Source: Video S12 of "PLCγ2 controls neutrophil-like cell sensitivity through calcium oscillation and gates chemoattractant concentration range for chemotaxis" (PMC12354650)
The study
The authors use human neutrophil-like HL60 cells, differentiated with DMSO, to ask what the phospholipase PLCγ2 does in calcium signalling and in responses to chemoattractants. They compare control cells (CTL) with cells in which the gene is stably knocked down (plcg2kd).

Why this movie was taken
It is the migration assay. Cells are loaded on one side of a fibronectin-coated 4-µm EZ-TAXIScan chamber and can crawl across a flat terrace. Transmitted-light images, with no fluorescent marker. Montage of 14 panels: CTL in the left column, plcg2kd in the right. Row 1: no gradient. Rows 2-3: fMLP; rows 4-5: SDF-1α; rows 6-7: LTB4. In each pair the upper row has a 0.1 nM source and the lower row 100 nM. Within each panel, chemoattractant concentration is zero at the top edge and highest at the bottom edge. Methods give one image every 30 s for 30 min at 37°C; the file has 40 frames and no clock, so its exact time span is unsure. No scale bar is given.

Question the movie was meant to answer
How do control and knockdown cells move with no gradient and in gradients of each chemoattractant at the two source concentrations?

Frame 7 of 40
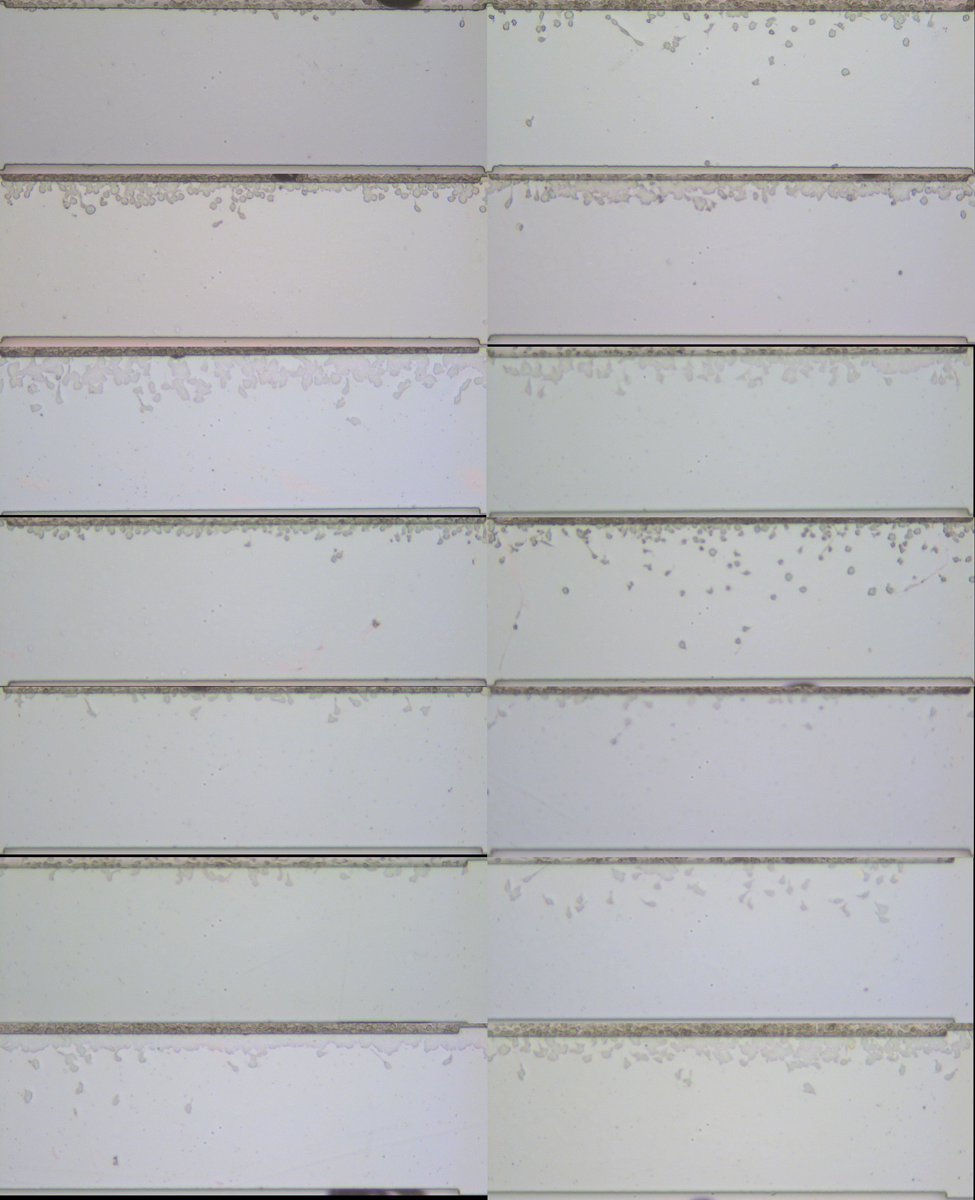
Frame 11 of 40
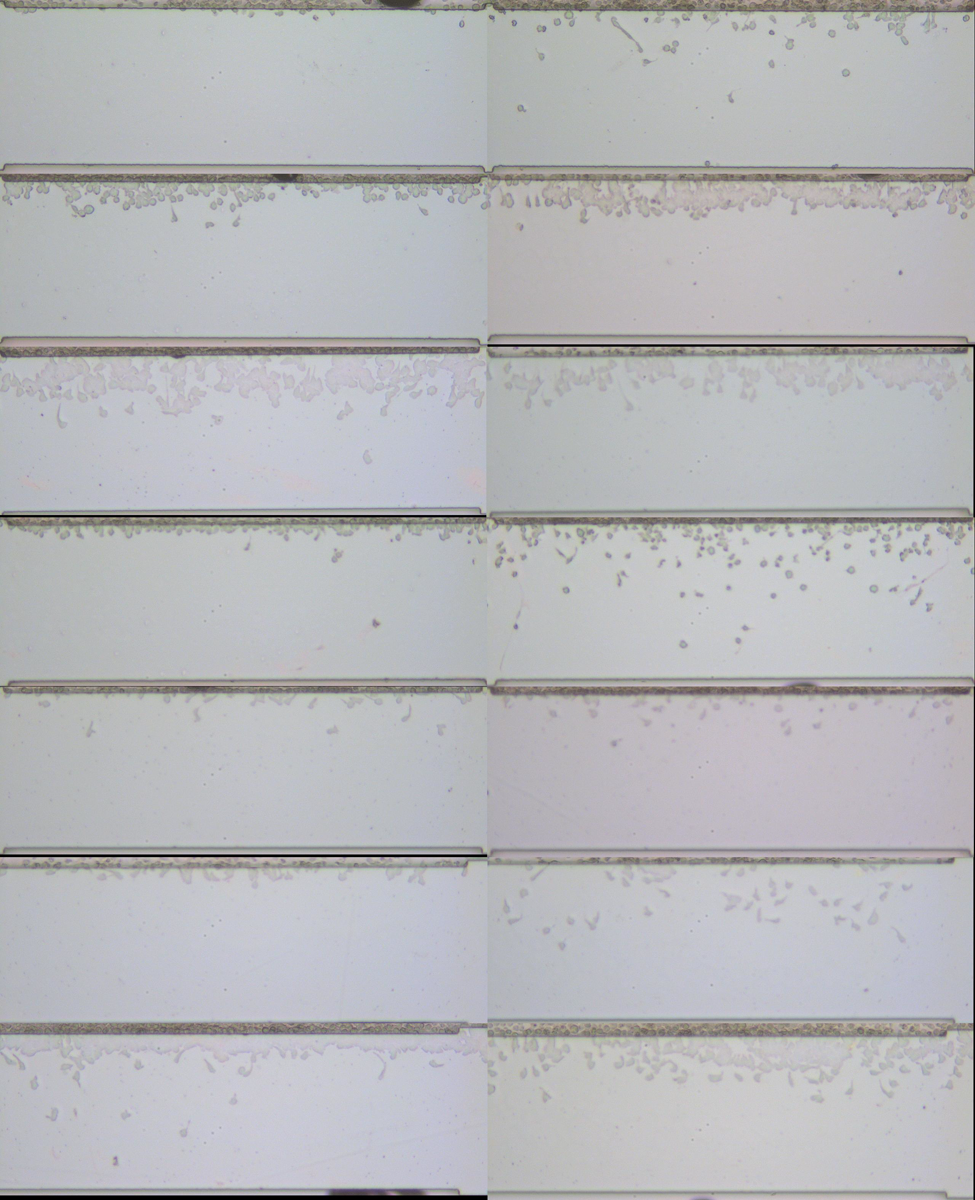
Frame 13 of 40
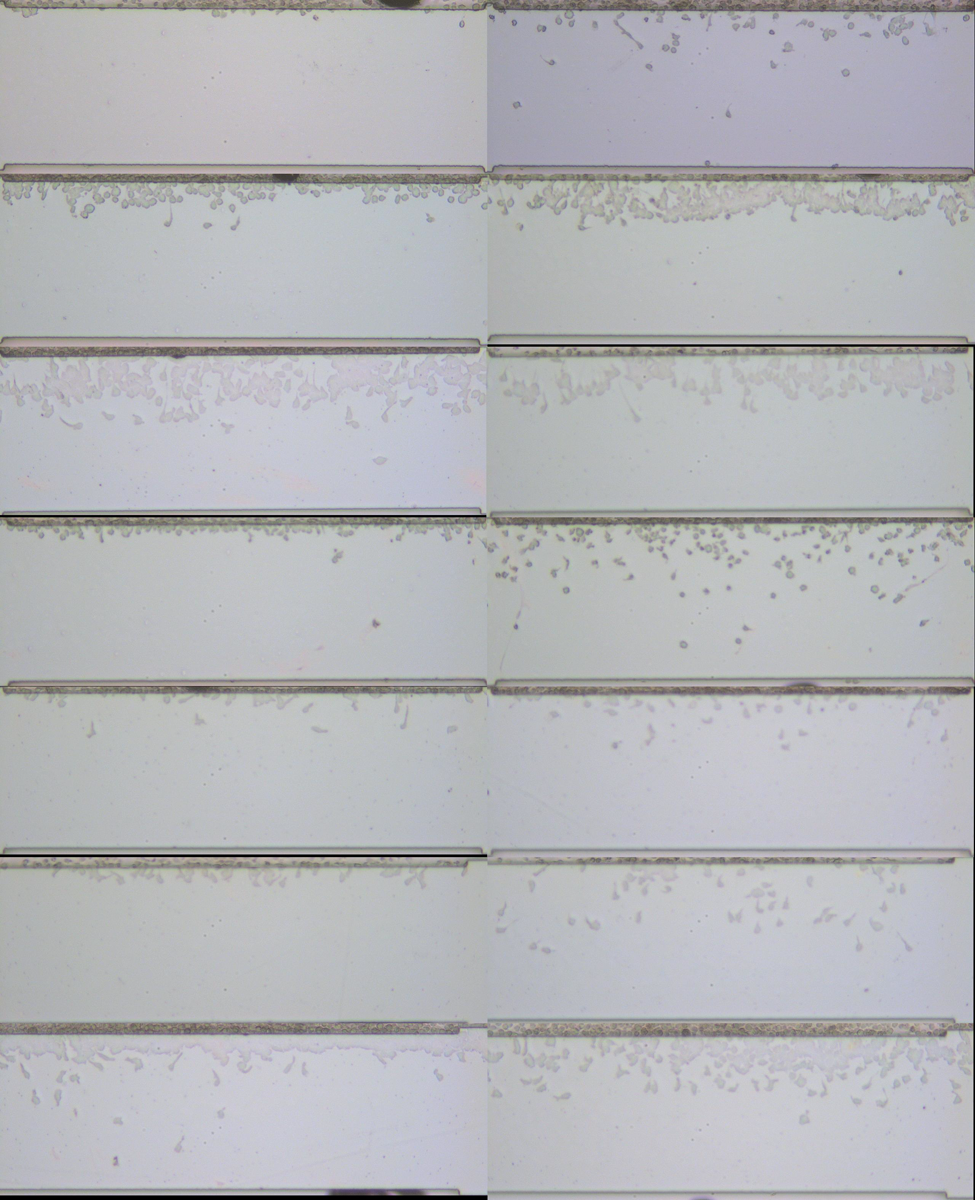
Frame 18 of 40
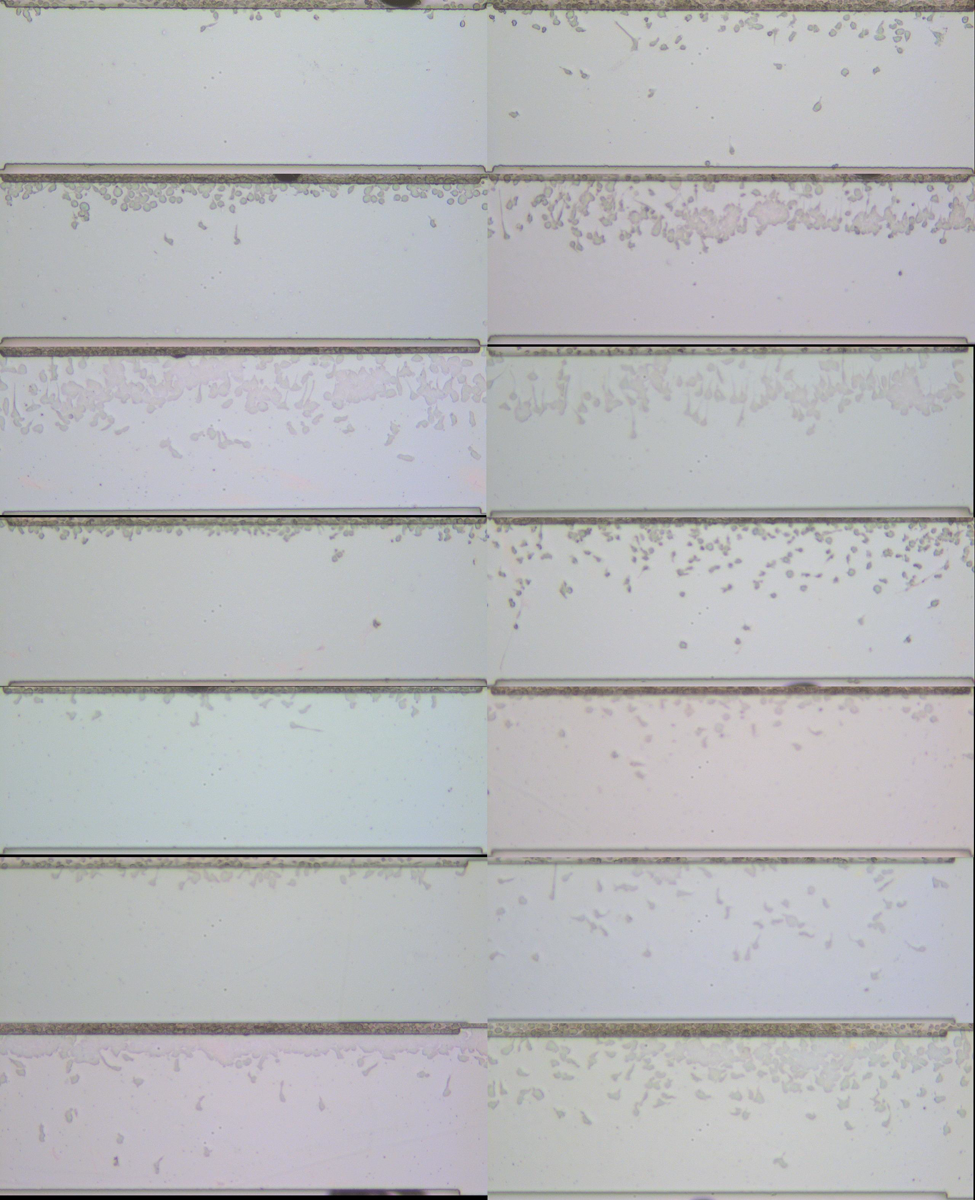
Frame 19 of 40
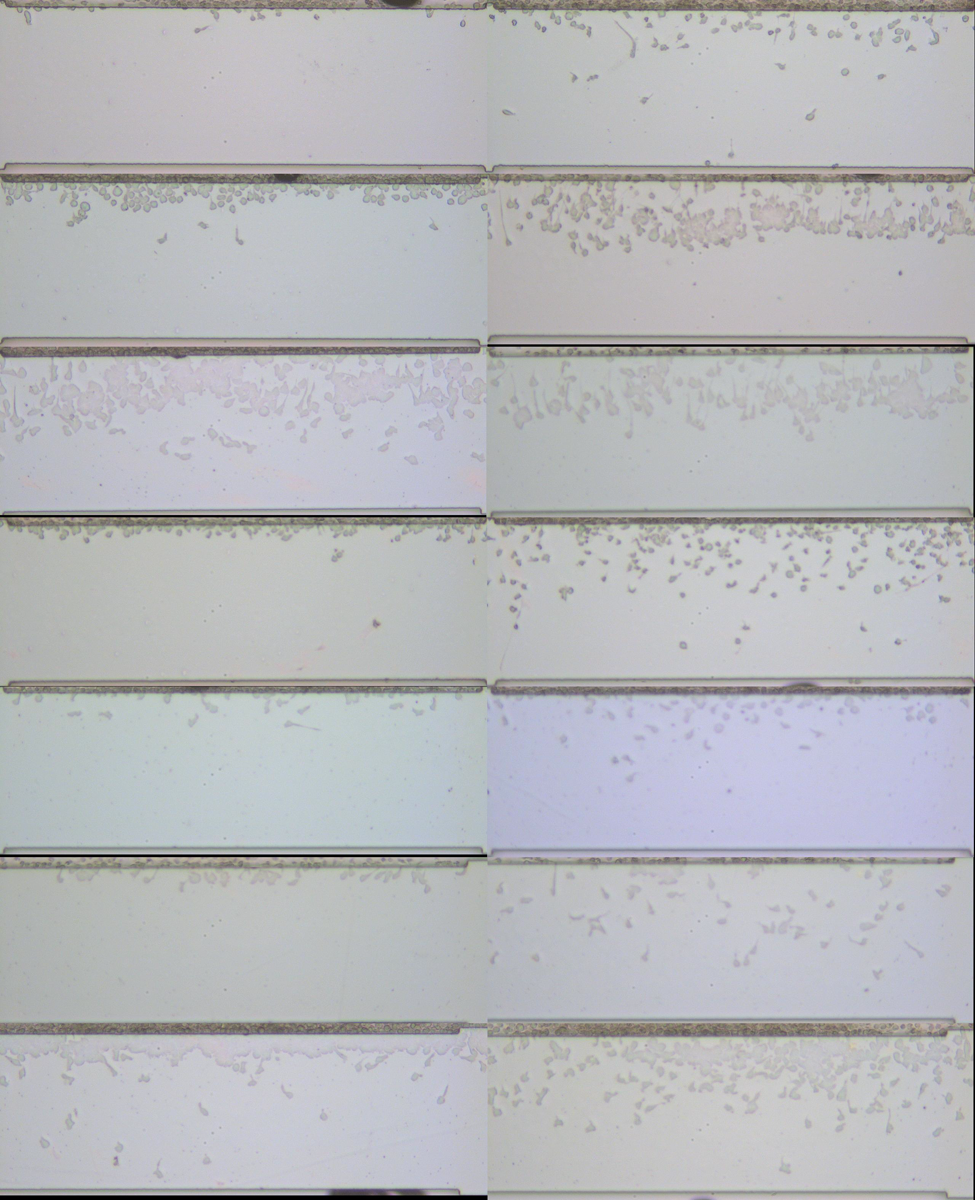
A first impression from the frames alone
Knockdown cells at low fMLP resemble controls at a thousandfold higher dose. Seen: both panels form a flat, nearly continuous margin that leaves the loading edge as a band, opens a looser zone behind it and breaks into patches and singles. Controls at 0.1 nM mostly remain round and packed at the edge. Inference: PLCγ2 loss may shift the spreading and recruitment dose-response toward lower ligand, rather than simply making cells faster. Greater basal motility or adhesion is an alternative, but the ungraded knockdown panel shows no comparable band.

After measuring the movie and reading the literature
Knockdown cells answer very faint fMLP strongly
In one chamber per condition, neutrophil-like cells with little PLCγ2 left the start line as a band toward an fMLP source so weak that most control cells stayed put; the source paper already reports this gain in sensitivity, and the band mostly resembles knockdown cells, not controls, at the thousandfold higher dose.

What cannot be tested here comes first: there is one chamber per condition, two doses and no replicate movie, so a thousandfold dose shift and its cause remain unproven. Spread area and cell darkness went against the proposed match.

What is seen is clear. Knockdown cells given a 0.1 nM fMLP source form a flat, nearly unbroken margin, leave the loading edge as a band, and break into patches and singles. When the panel is cut into eight strips, all 8 advance by 31-45% of the terrace between frames 7 and 32; of control strips at the same dose, 0 of 8 advance more than 5%. The four ungraded knockdown strips of similar density to the sparsest moving strips advance by 9% or less, so neither crowding nor restlessness readily explains the band.

The likeness to controls at 100 nM is looser. Those controls also make a broad advancing zone, but its 8 strips move 19-28%, below every knockdown strip. They start at once and slow; both knockdown fMLP panels start late and keep going. Knockdown at 0.1 nM is nearer to knockdown at 100 nM in 25 of 34 frames and 3 of 4 panel quarters, and a two-frame delay halves that distance; controls at 100 nM are nearer in the other 9 frames and 1 quarter. Clearing behind the band does not separate knockdown at 0.1 nM from controls at 100 nM. Isolated cells have similar areas in the four fMLP panels.

The biological core is the source paper's conclusion: loss of PLCγ2 lets cells answer a sub-threshold dose. Fig. 6B already plots knockdown at 0.1 nM alongside controls at 100 nM with similar speed and path, and Figs 3-5 show stronger Ras, PIP3 and actin responses at 0.1 nM. The same group's review describes the same behaviour after loss of the RasGAP CAPRI.

My explanation, about 80% likely, is sensitised recruitment from a crowded edge. The route through Ras in these migrating cells is inferred from the paper, and cell-cell coordination is untested. Basal motility, chamber differences and ligand carry-over remain smaller alternatives.

One caution on the printed figure: control tracks for 0.1 nM fMLP and 0.1 nM SDF-1α look identical by eye, though the movie panels differ.

Verdict: real band, partial match, main message already published with this movie. What is left is a one-chamber lead that the knockdown front hardly depends on fMLP dose.

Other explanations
1. Higher basal motility or adhesion alone: about 10%. For: raised resting Ras, protrusions at time 0, 2 of 8 ungraded KD strips moved 0.20-0.25. Against: 4 of 4 density-similar ungraded strips moved 0.09 or less; published directionality about 0.13 against 0.63 (plot reading).
2. Loading density or chamber effect as main cause: about 5-10%. For: panels differ in density; n=1 chamber each. Against: CTL0.1 strips of coverage 0.10-0.12 (3 of 8) moved 0.04 or less, KD0.1 strips of 0.10-0.12 (4 of 8) moved 0.31-0.45. Density may still shape band continuity.
3. Real fMLP near KD0.1 higher than stated (carry-over or leakage): about 5-10%. For: KD0.1 resembles KD100 delayed by 2 frames. Against: no direct sign; separate 0.1 nM stimulation in the paper also shows KD hypersensitivity.
4. Genotype-specific motion: late start and sustained advance shared by both KD fMLP panels. Favoured over superposition on CTL100, but overlap among quarters and n=1 limit it; compatible with sensitisation.
5. More spreading: not supported.
6. Drift, duplicated frames, display scaling: rejected.

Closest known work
Nearest opened: PMC12354650 (source): same movie, cells and doses; reports the sensitisation. Left over: band form, late start, and closeness of the two KD doses. PMC9630474 (opened): review from the same group; loss of the RasGAP CAPRI gives raised basal Ras, flatter faster-spreading cells and better chemotaxis at low or subsensitive dose, worse at high dose. Same mechanism class, different gene; no band described in passages read. PMC8639426 (CAPRI, PNAS): tried, not in the open collection. PMC8362602 (Dictyostelium C2GAP1): abstract only, analogous. plcg2-/- mouse neutrophils with improved low-dose chemotaxis: cited in the source Discussion, originals not opened.

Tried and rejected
Edge-based segmentation merged cells and debris; replaced by local darkness, overlays checked (13). First isolated-cell script failed on a crop mismatch (28), rerun (37). The 15%-occupancy front is noisy in sparse panels, so centroid and profiles were added. Inscribed radius did not tell sheets from packed round cells. Spread area and darkness went against the first reader. Clearing behind the band, offered at first as a KD feature, separates KD100 but not clearly KD0.1 from CTL100. No single-cell tracking was done; Fig. 6B supplies it. No scale bar or sure clock, so speeds are in % depth per frame. Searches (11, 12, 15-17, 21, 22, 33, 34) found nothing closer.

